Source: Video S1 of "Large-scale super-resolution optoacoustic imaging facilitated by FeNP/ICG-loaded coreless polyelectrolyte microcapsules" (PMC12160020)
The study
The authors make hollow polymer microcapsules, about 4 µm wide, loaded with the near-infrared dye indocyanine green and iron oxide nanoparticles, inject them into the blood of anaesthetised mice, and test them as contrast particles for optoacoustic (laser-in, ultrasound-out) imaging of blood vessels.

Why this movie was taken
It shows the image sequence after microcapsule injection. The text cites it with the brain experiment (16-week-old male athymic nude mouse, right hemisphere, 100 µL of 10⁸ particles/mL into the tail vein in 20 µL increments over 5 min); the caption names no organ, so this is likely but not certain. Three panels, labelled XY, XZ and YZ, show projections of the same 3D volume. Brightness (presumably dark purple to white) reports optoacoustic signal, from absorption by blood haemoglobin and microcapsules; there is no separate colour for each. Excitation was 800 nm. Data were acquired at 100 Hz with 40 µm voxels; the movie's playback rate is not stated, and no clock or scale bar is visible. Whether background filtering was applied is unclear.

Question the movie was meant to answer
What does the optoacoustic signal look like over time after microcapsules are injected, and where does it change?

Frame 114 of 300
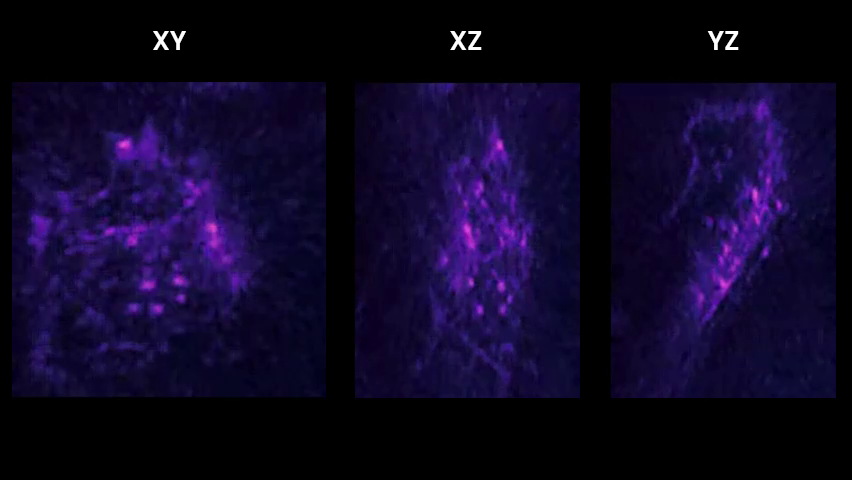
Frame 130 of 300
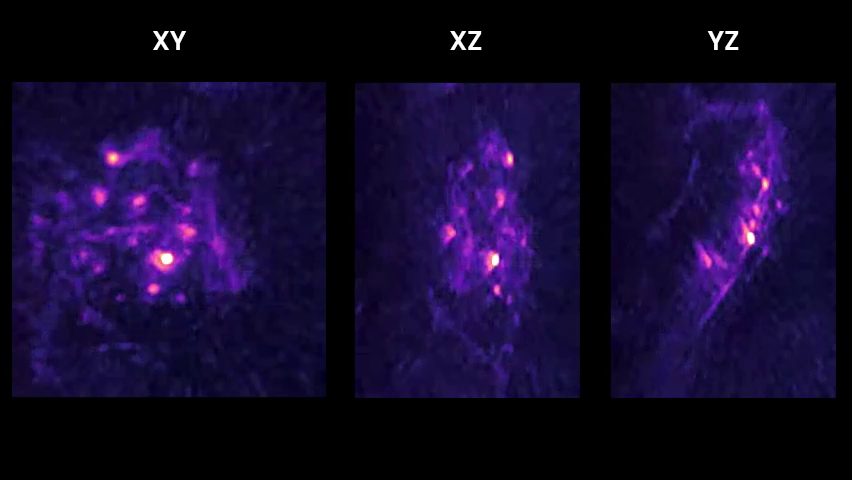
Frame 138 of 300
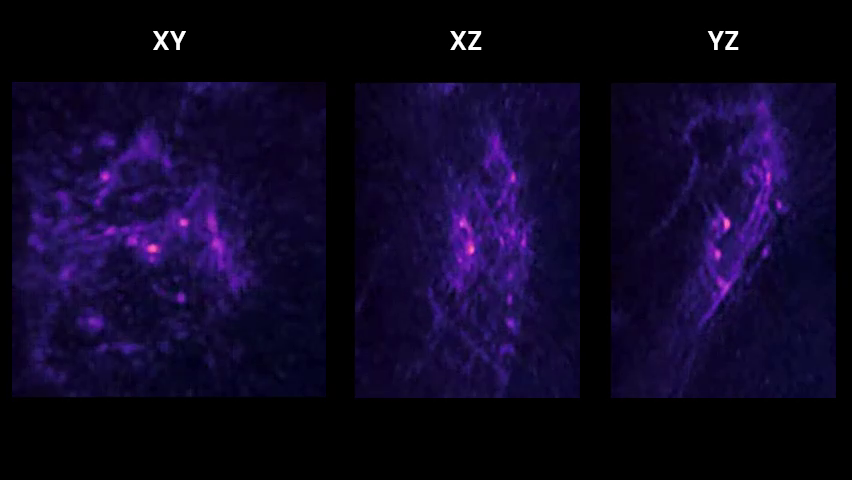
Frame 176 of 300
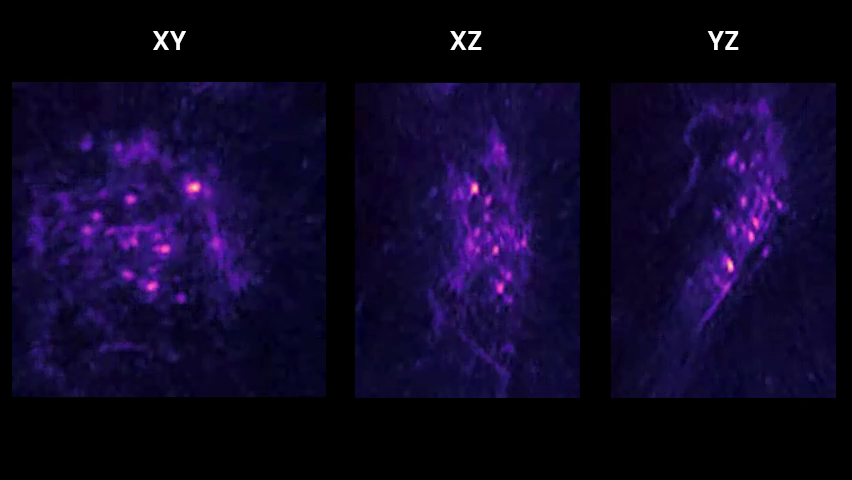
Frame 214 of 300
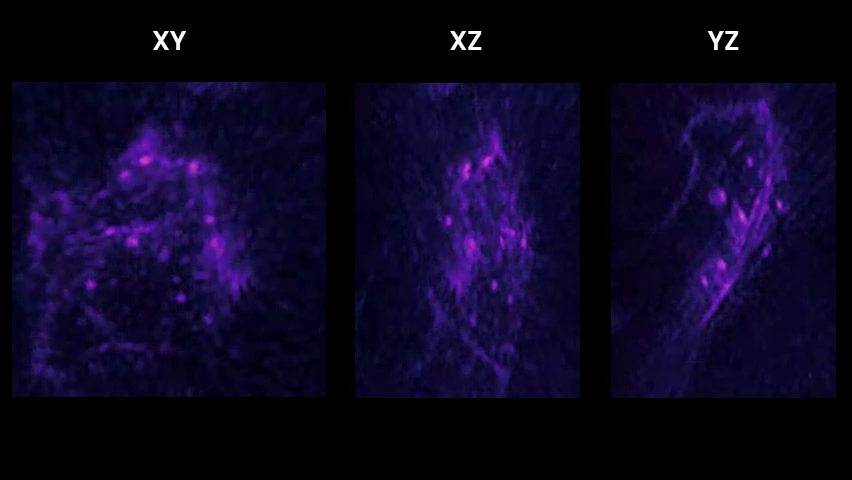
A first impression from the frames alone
Separate particles repeatedly appear or linger at almost the same unoutlined site. Frames: a compact point lies at nearly the same XY place, just inward of and slightly above the isolated spot, at frames 103, 114, 120, 129, 176, 197 and 231, with a very close position at 298–300. The site is dark in many intervening frames (for example 138, 163, 214 and 257), so this is not one lodged particle. No steady vessel is outlined there. Inference: an unseen branch probably has a fixed point where particles slow, such as a branch point or the place where the vessel turns down from the surface. A steep descent would stop XY motion and make particles pile up there in projection. The particles thus reveal a structure that the steady blood signal does not.

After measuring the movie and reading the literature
Microcapsules slow where a brain artery branch dives
In one mouse brain movie, dye capsules ran down a surface artery branch to the same end point, and in 7 of 10 separate passages a capsule then dropped in depth, marking a downward-turning vessel that the paper's own flow maps already show.

What could not be tested comes first: there is no second animal, no raw volume, no sensitivity map and no independent angiogram. Everything below is one movie of one mouse.

The reader saw particles turn up repeatedly at one unlined spot and guessed that a hidden vessel dives there. In 7 of 7 named frames from 103 to 231 a particle lies within 5 px of one point, and 4 of 4 named dark frames are empty. Four more arrivals were missed, at 76, 83, 167 and 243. The 298-300 item fails: the bright particle is still upstream and the faint spot lies at another depth. Nor is the approach wholly unlined: the branch is faintly visible before the particles come, though the site itself is not.

Stepping through frames, particles leave the middle cerebral artery corner and run down this branch; kymograph streaks flatten at the site. The still frames hid that route.

The side panels share axes with the main one, so depth can be read. In 7 of 10 events a particle then drops at least 8 px with little XY shift. The same measure gives 0/19, 2/12 and 1/11 upstream and 53/684 over 81 other centres; a looser link rule gives 103/684. Five clean tracks drop 13-18 px, about 0.3 mm. I set the depth criterion after seeing the drops, so the statistics are descriptive. The 3D step halves on arrival, 14.8 to 6.5 px per frame (11 events), so the stopping is probably part projection, part true slowing; its cause is untested.

Results against: 3 of 10 events do not fall, and the 103 event is a mixed cluster. Equal-gate links show a net fall in only 5 of 11 arrivals, since links jump between particles in crowds. A cruder test did not separate the site from other spots. Between 1 and 4 of 81 other centres dive as often, so this is one turning point among several.

The likeliest anatomy is a surface arterial branch ending in a penetrating arteriole. Direction and continuity are seen; "arteriole" is inferred, and a surface outlet is a coin-toss.

The paper's Fig 3 shows the same field. The localization maps draw the branch to this point, including the 24 s map, and the directional map turns from toward-array to away-from-array at its tip. The text says capsules reveal penetrating vessels hard to see in standard images. Figs S3 and S4 add nothing about the site. Among other papers opened, the nearest is the group's droplet study, which already shows penetrating branches. What remains is a particle-level description of ordinary anatomy.

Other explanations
1. Detector-sensitivity or illumination peak (about 4%): predicts brightening in place. Against: inbound tracks and falls in depth in 7 of 10 events. No sensitivity map is available, and fading after arrival may partly be weaker light at depth.
2. Chance recurrence in a wide bed (about 3%): against, 11 arrivals start within a few px in x, y and z and most share one route. But several other sites are as busy.
3. One lodged particle (under 2%): against, dark gaps and separate inbound tracks.
4. Apparent depth falls made by identity swaps between particles: real in crowded frames (76-83, 103-109) and adds false falls, as the control rate rising from 53 to 103 of 684 with a loose gate shows. Unlikely to explain the five clean tracks, which also appear in the unlinked depth-time plot; about 3%.
5. Slowing is only projection (separate from 1-4; about 15%): for, XY speed falls more than 3D speed. Against, the 3D step also halves in 11 events, though several of those links jump between particles.

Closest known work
Nearest: PMC12160020 (source; opened): same data type and, by position, the same branch with its descending tip; only the particle-by-particle account of the turn is left over.
PMC10275987 (opened): same group's LOT (localization optoacoustic tomography) with microdroplets in mouse brain; tracks a droplet from a deep artery to the surface, shows pial arterioles with penetrating branches, and says standard images miss vertical vessels because of limited view. Differs: other particle, opposite route in its example.
PMC9048085 (opened): 3D ultrasound localization in mouse brain; separates downward arterioles from upward venules, speed falling in deeper cortical layers. Differs: microbubbles, no single turning site.
PMC13087747 (opened): ultrasound against optoacoustic localization in mouse brain; faster large vessels, slower microvessels.
PMC6060052 (opened): original LOT paper; localised particles recover structures hidden by limited view.
Left as new: nothing of general interest; a description of about 10 passages at one ordinary vessel bend.

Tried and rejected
Occupancy as a hot-spot test: high but not unique. Median depth change at ten other spots: several fall as much or more (for example -21 at (90,182), -9 at (148,108), against -6 at the site); it mixes identities, so it neither supports nor refutes. First speed test (14.6 against 6.1 px/frame) used a tighter gate after arrival; replaced by an equal-gate test. Detection-level count (22/32 site, 34/213 elsewhere) replaced by the event-level count because detections in one passage are not independent. Absolute speeds (roughly 30 mm/s in, 13 mm/s out) need one movie frame per 10 ms, which is not stated.

